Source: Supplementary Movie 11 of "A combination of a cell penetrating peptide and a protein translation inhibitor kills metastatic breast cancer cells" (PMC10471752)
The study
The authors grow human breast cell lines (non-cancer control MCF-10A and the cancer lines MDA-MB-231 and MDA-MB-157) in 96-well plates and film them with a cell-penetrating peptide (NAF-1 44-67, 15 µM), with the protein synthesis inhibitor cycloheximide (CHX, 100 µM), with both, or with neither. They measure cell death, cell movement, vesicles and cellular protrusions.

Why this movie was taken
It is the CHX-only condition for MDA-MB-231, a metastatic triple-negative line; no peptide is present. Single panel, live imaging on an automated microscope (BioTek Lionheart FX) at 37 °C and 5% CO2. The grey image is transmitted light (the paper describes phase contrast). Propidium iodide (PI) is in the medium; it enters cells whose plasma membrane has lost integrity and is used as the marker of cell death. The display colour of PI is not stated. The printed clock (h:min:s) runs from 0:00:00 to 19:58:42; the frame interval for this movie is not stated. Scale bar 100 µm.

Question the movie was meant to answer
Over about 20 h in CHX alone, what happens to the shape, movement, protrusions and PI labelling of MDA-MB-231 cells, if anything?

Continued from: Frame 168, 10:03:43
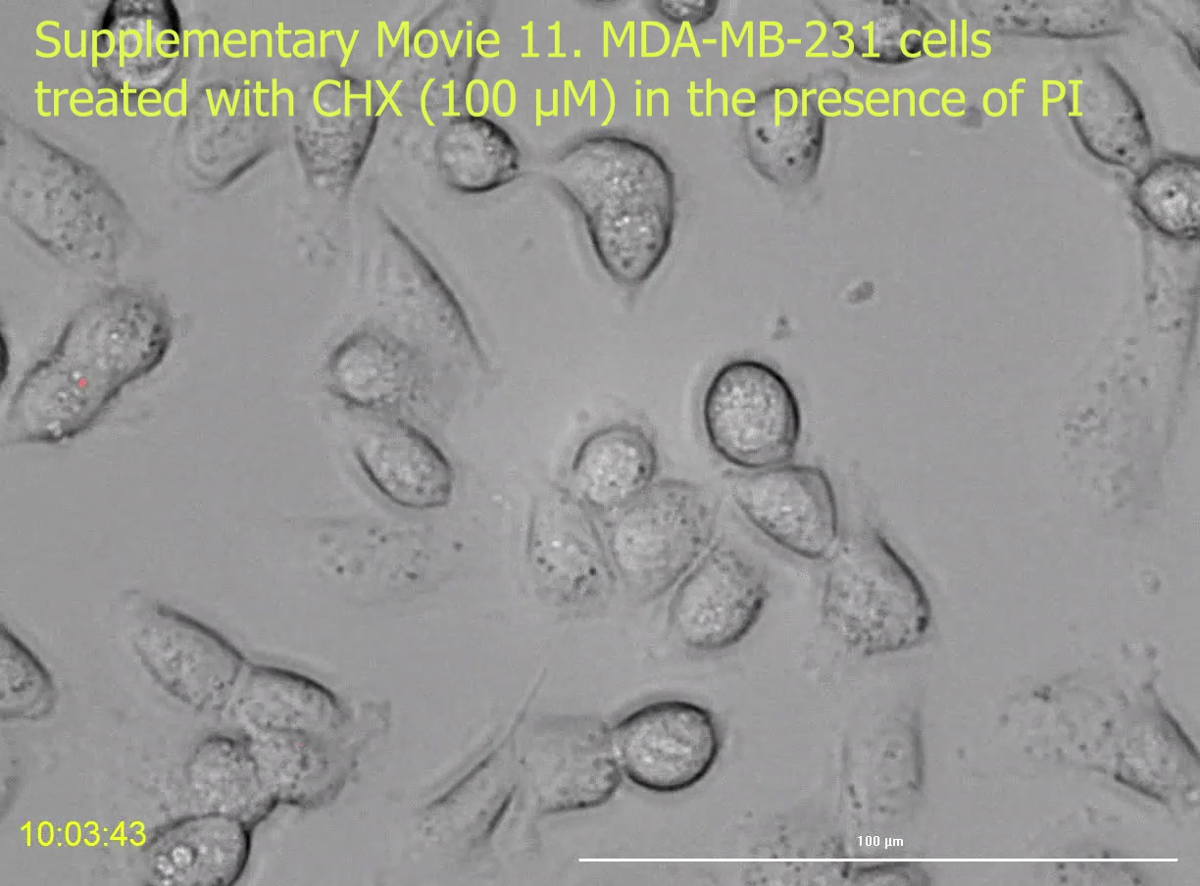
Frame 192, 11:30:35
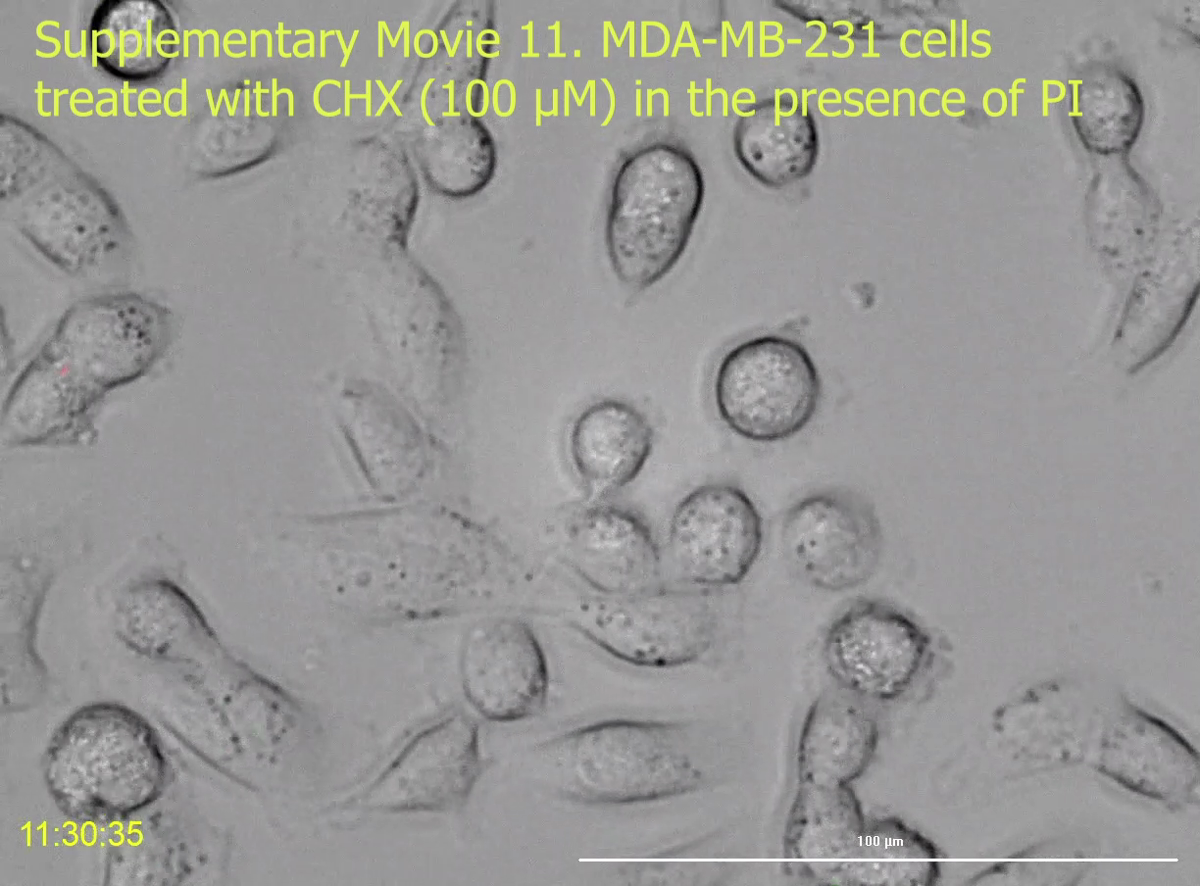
At eleven and a half hours in CHX, MDA-MB-231 cells still reverse rounding and pull apart from neighbours, so existing adhesion and actomyosin proteins remain usable. The round cell near the bottom becomes oval, then by 10:47 spreads into a spindle without dividing, so reattachment explains its rounding better than mitosis does. Two members of the central cluster thin until barely visible at 10:47, then contract again by 11:00. By 11:30 the small ball above them is left on a narrow stalk. A straight thread, visible at 10:25 and 11:17, runs from this ball across the cluster to a cell near the bottom, so the stalk is probably one end of a long tether or retraction fibre. Left of the cluster, a neighbour spreads onto the long flat cell by 11:09 and the two outlines merge.

Rounding is also common. Two angular cells beside the large sphere round up by 10:25 and separate by 11:09; one then keeps a soft edge while the other turns granular and ragged, perhaps ruffling or early injury. The upper vesicle-rich cell broadens to a triangle, then contracts after 11:13. The large sphere does not spread in this interval, suggesting weak adhesion.

The PI speck comes and goes within the left pair, and a second sits among the dark vesicles of a flat, well-spread lower-left cell, fitting engulfed debris in living cells. No whole nucleus is evidently PI-positive.

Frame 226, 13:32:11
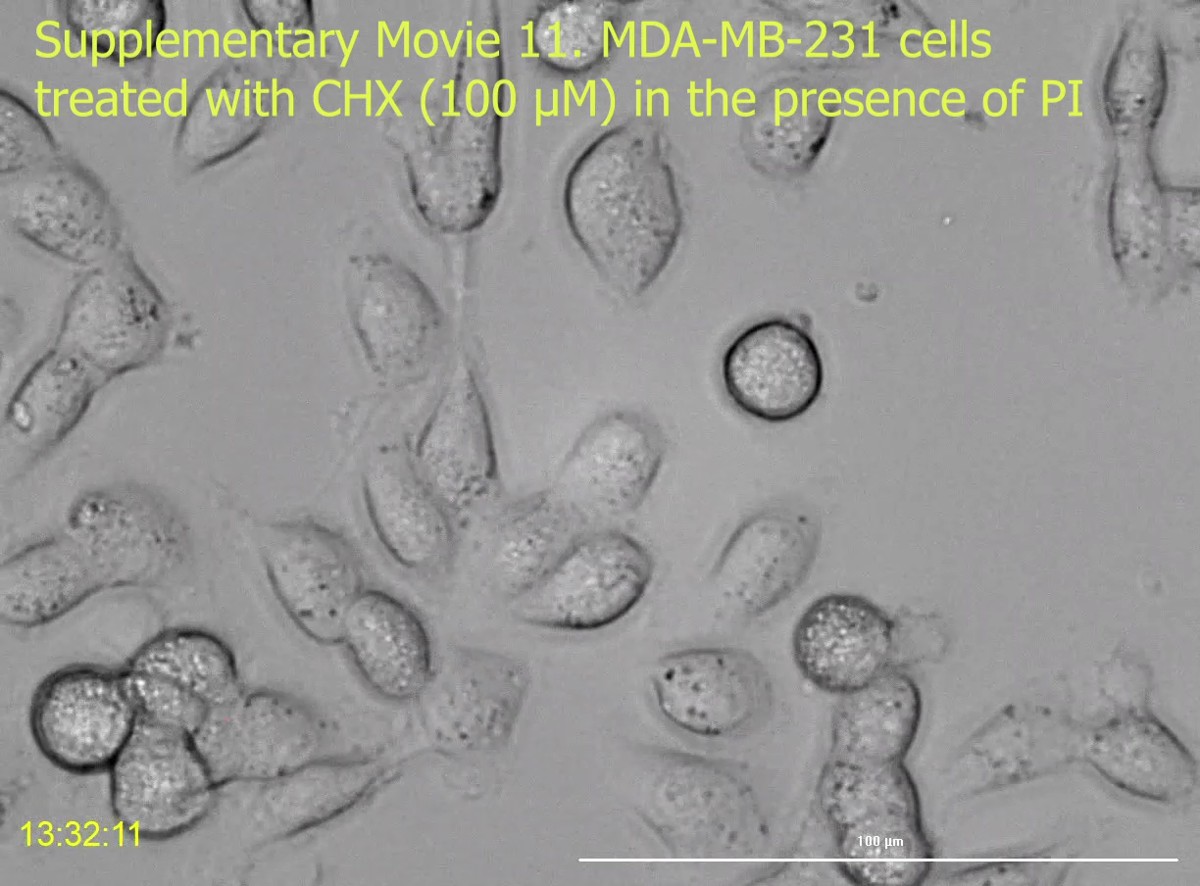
At thirteen and a half hours in CHX, MDA-MB-231 cells still crawl and re-spread, but more of them hold short oval shapes with little thin margin. The long flat body left of centre proves to be two overlapping cells: a boundary crosses it by 12:22 and the right-hand cell bulges out as a separate oval by 12:31, consistent with contraction and sliding apart rather than one cell shortening. Meanwhile the ball on a stalk and the soft-edged round cell both spread, the latter from 11:52, so their rounding was reversible. The ball flattens as its tether is lost between about 12:10 and 12:22.

Upper-left neighbours separate but stay joined by a thin thread by 13:10, probably a retraction fibre or stretched contact. At lower left, granular rounded cells rearrange repeatedly into a tight group, beside and partly over flatter ones.

The ragged cell smooths into a sphere by 12:53, weakening my injury reading, yet by 13:32 it bears a pale, granule-poor bulge, and a lower-right cell has a similar one. These may be blebs from cortex detachment, reversible or early injury. The large sphere stays round. No whole nucleus is evidently PI-positive.

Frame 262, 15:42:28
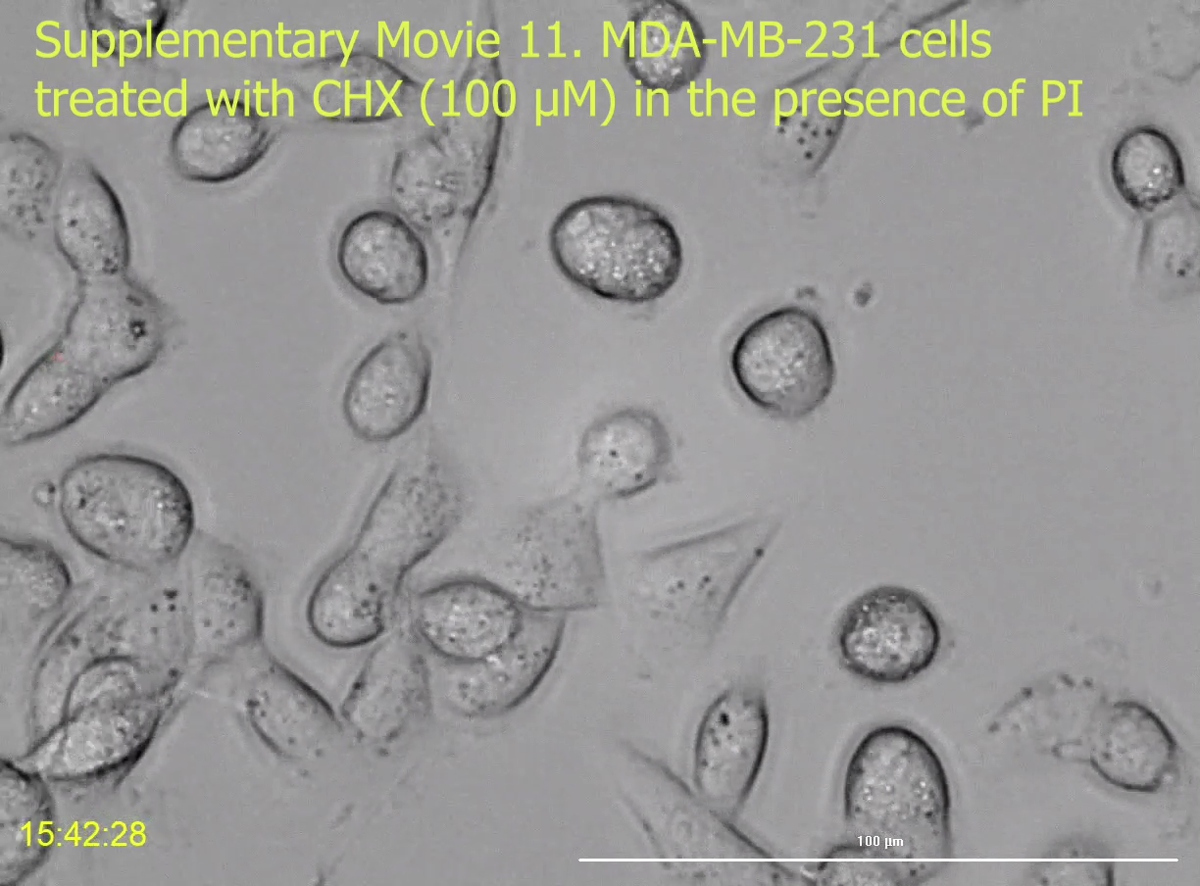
At more than fifteen and a half hours in CHX, MDA-MB-231 cells still switch between spreading and rounding, so the remaining adhesion and actomyosin proteins are functional. The oval cell right of the central cluster spreads into a thin triangle by 14:59, and granular rounded cells at lower left flatten into an overlapping sheet, mostly after 15:20. The long-rounded large sphere becomes angular with a softer rim by 15:42, probably another partial re-attachment.

Other cells contract. The vesicle-rich upper body loses its taper after 14:37 and is nearly round by 15:20; at 15:33 it is two-lobed with a notch, then oval by 15:42, as two overlapping cells or one constricted cell would look. The upper-right cell rounds beside its neighbour.

At lower left, a two-lobed body forms by 13:53 and smooths into one oval by 15:42. It could be a constricted cell relaxing, two overlapping cells or furrow regression; nuclei are not resolvable.

Both pale bulges disappear, favouring reversible blebbing over early injury. The left-hand PI speck returns from about 14:15 and persists intermittently, but no whole nucleus is evidently PI-positive.

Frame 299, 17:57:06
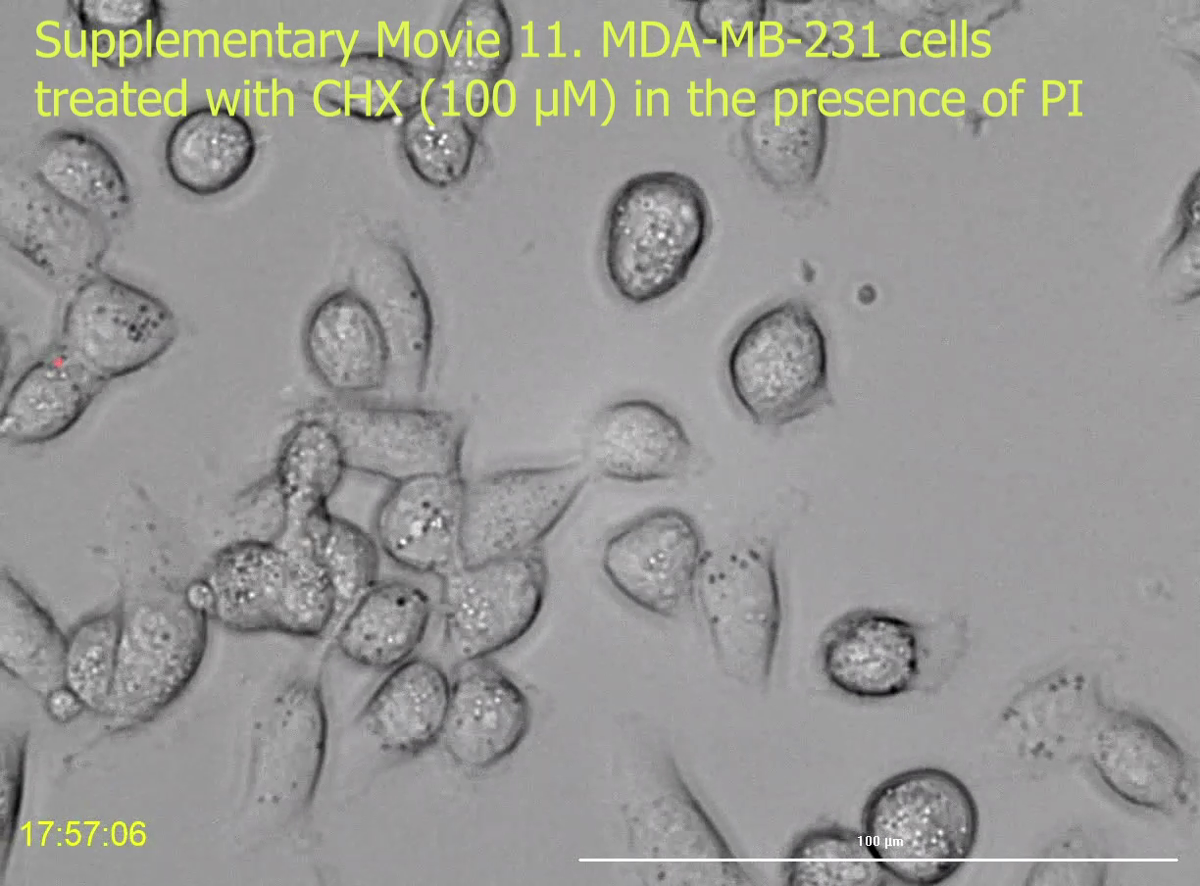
Existing adhesion and actomyosin proteins still drive crawling, spreading and contraction at nearly eighteen hours in CHX. The large oval at lower left stretches into a sausage by 16:25, moves about 25 µm into the neighbouring cells, then shortens after 17:35, carrying a small ball at its rear throughout. The ball could be a persistent bleb or attached debris. Travel as one unit favours a single cell over two overlapping ones, but its nuclei remain unresolved.

Beside it, a granular cell's knobby protrusions at 16:04 are gone by 16:25, again fitting reversible blebbing. It then stretches against a lower cell, their contact narrowing to a neck by 17:13. The cells gather into a larger cluster by movement, without a visible division.

The long-rounded sphere becomes pointed by 16:51 and angular with thin margins by 17:57, supporting partial re-attachment. The thin triangular cell contracts as the oval below it spreads. The left PI speck persists, but no whole nucleus is evidently PI-positive.

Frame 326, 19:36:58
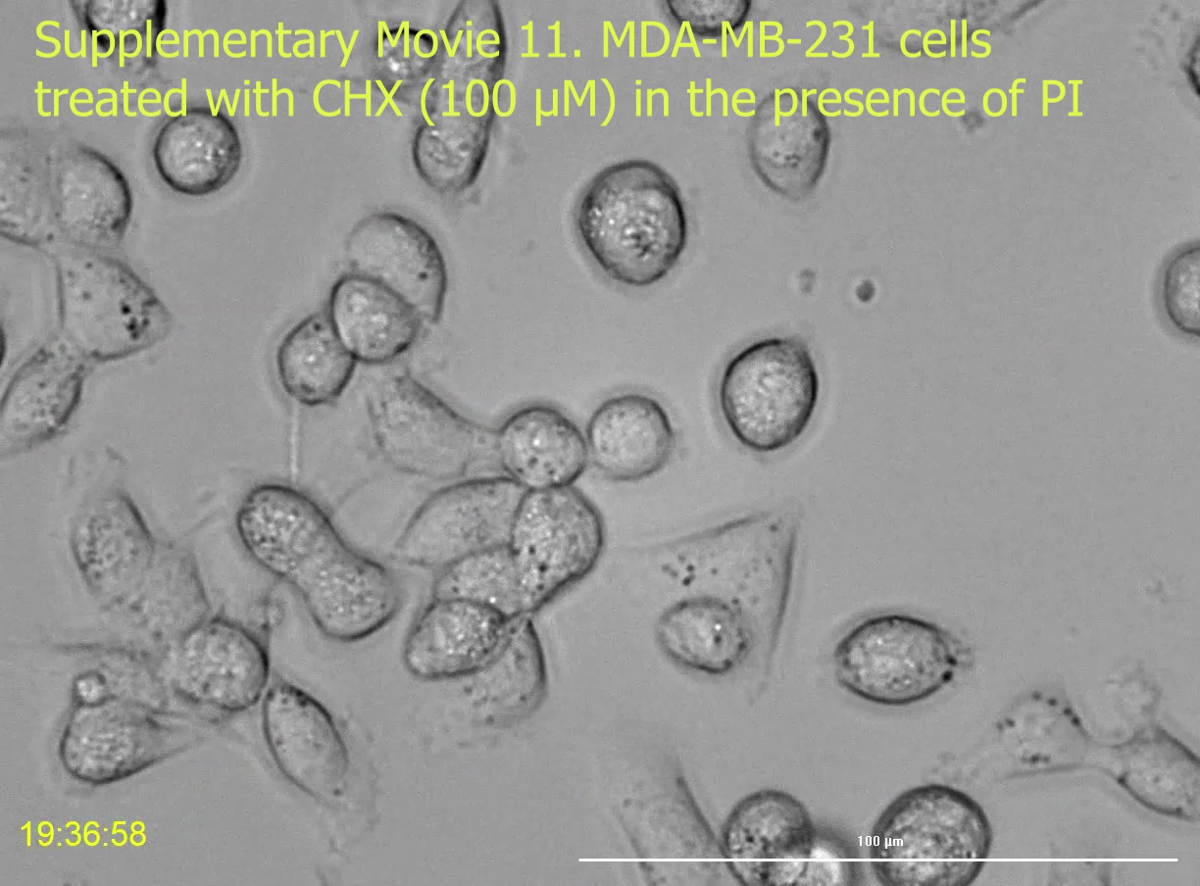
At more than nineteen and a half hours in CHX, MDA-MB-231 cells can still break contacts and crawl apart, so existing actomyosin and adhesion proteins remain usable. The central cluster has loosened into smaller groups, supporting weak, reversible contacts. One member stretches upward into a spindle by 18:31, trailing a long thread across the cluster, then rounds into a ball by 18:49 and later meets two neighbours. The thread persists to 19:36, probably a retraction fibre or stretched cell-cell tether.

Beside it, a body elongates from 18:49 and becomes a smooth dumbbell by 19:15. It could be two adhering cells, one constricted cell or attempted division; the waist does not clearly deepen, and nuclei are unresolved.

The vesicle-rich flat cell on the right widens into a triangle, with an oval neighbour against or over it. The long-rounded sphere loses its thin margins and is compact again, so its re-attachment was not sustained. No whole nucleus is evidently PI-positive, giving no sign of widespread membrane failure.

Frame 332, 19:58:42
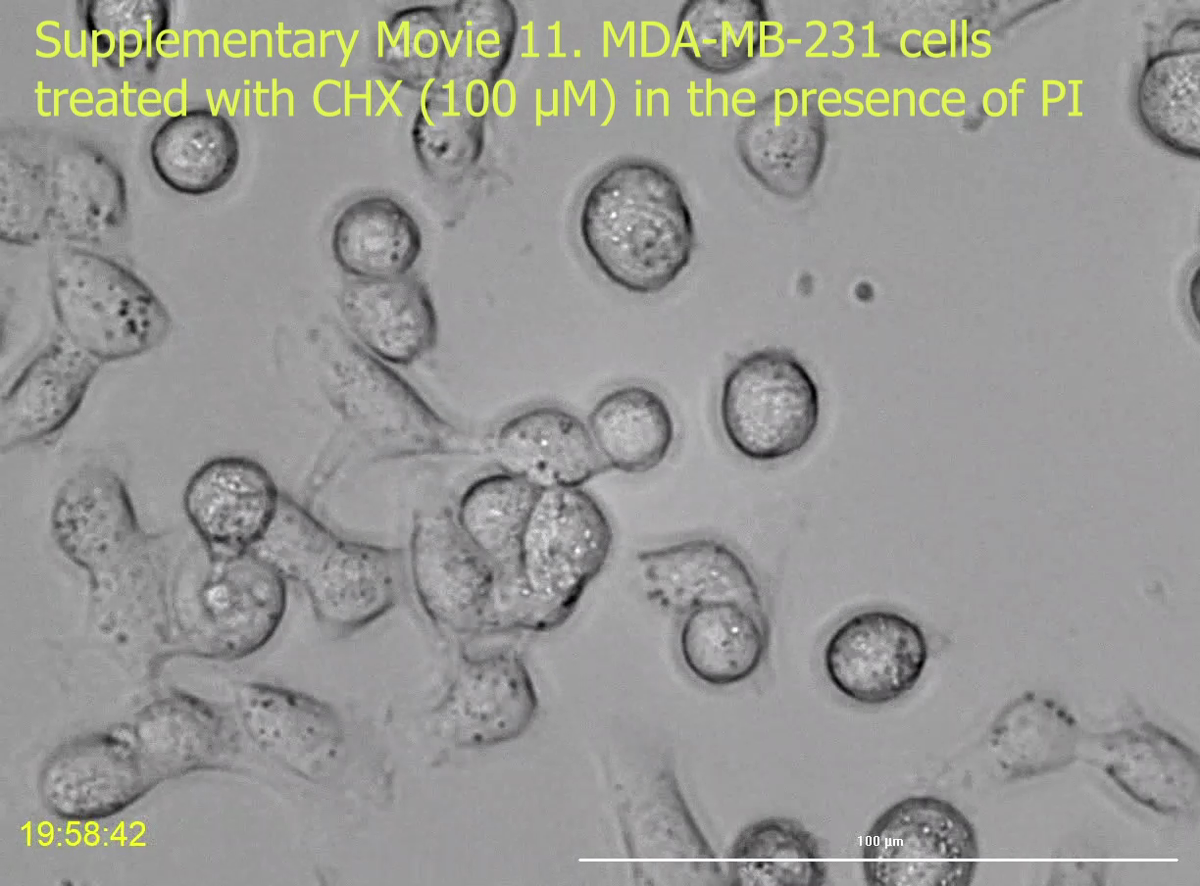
At the last frame, nearly 20 hours into CHX, MDA-MB-231 cells still contract, swap partners and relocate, so existing actomyosin and adhesion proteins remain usable. The threaded cell pulls free of its two neighbours by 19:41 and rounds up. After 19:45, it then travels about 24 µm toward the thread's far end as the thread shortens and disappears, ending between the dumbbell and a round lower cell. This fits a tether under tension reeling the cell in, though crawling could contribute. The dumbbell flattens without its waist deepening, which weakens attempted division.

The vesicle-rich triangular cell holds its shape until 19:54, then within about four minutes collapses around its now round neighbour, probably by abrupt adhesion release and contraction. The oval cell to its right loses its tapered end and rounds.

No whole nucleus is evidently PI-positive. CHX alone has therefore produced no visible widespread membrane failure; compact rounding has become common but often reverses. Rounding by itself does not single out CHX, because many cells also round in the untreated movie of this line, where broad spread cells persist and the field becomes crowded.

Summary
MDA-MB-231 cells crawl by coupling actin-driven edge extension to integrin adhesion, actomyosin contraction and rear release. These parts are mostly recycled, so existing stocks could sustain movement while CHX blocks replacement. At 0:00 the population mixed thin sheets, spindles with long processes and compact cells. Over the first 2.7 h, cells spread, retracted and reversed polarity within minutes; at 2:27 many were flat or tapered. One spindle lost about 40 µm of process between 0:08 and 0:13, probably by tip release, recoil and contraction. A loosely held round cell moved to and fro rather than travelling.

By 5–7.5 h, compact rounding was more common and sometimes lasted for hours, yet at 10:47 one rounded cell spread again without dividing. At 11:30, spheres stood beside spread neighbours. Cells met, overlapped and separated repeatedly, some joined by long thin tethers. At 19:58 many were round or oval, often in groups, with few long processes. Contraction, spreading and displacement continued throughout. Gradual loss of short-lived adhesion or signalling proteins could explain the shift: in HT-29 colon carcinoma cells, one hour in CHX lowered matrix adhesion [PMC2374274]. Time in culture or local contact could contribute.

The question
Partly answered. The frames at 0:00, 2:27, 11:30 and 19:58 show shape shifting from many spread or spindle forms toward compact ones, with fewer long protrusions. Movement persists: the threaded cell shifts about 24 µm between 19:45 and 19:58. Protrusions still form and withdraw late in the movie. No whole nucleus of an attached cell is evidently PI-positive. PI marks only small bodies: a fragment with a core of about 4 µm that appears on the left pair at 6:52 and fades, and specks of about 1–2 µm there and in lower-left and lower-right cells that still spread, probably debris. Dead cells could have floated away, and a single field is not a viability count, but PI works in this line: with peptide plus CHX, most of the field is labelled by 2:46.

In the untreated movie, many cells also round and small PI-like spots also occur, but broad and spindle cells persist and the field becomes crowded. The CHX field stays sparse. The clearer differences are therefore lack of crowding and loss of thin, spread shapes, not rounding alone; no change in speed was established, and one field per condition cannot prove a CHX effect.

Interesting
First, the sphere right of centre stays within about 16 µm from 4:59 to 19:58 and mostly round, yet pushes out a thin sheet at 9:20 and partly re-spreads at 15:42–17:57. Protrusion is intact, so weak anchorage is likelier than mitotic arrest; confidence is moderate. Paxillin and phospho-histone H3 staining, plus CHX washout, would test this.

Second, no completed division was recognised in 20 h, and several apparent two-lobed cells relaxed or proved to be overlapping cells. CHX could prevent mitotic entry by depleting cyclins, and the crowding of the untreated field fits this, but overlap hides events and cells can move in or out. A FUCCI reporter in treated and control cells would help.

Third, late cells wrap around others: the triangular cell collapses around a round neighbour after 19:54, and clustered cells overlap at 19:58. This could be simple overlap, adhesion or early cell-in-cell engulfment; engulfment is a low-confidence guess. Two-colour membrane labelling with confocal stacks would distinguish them.

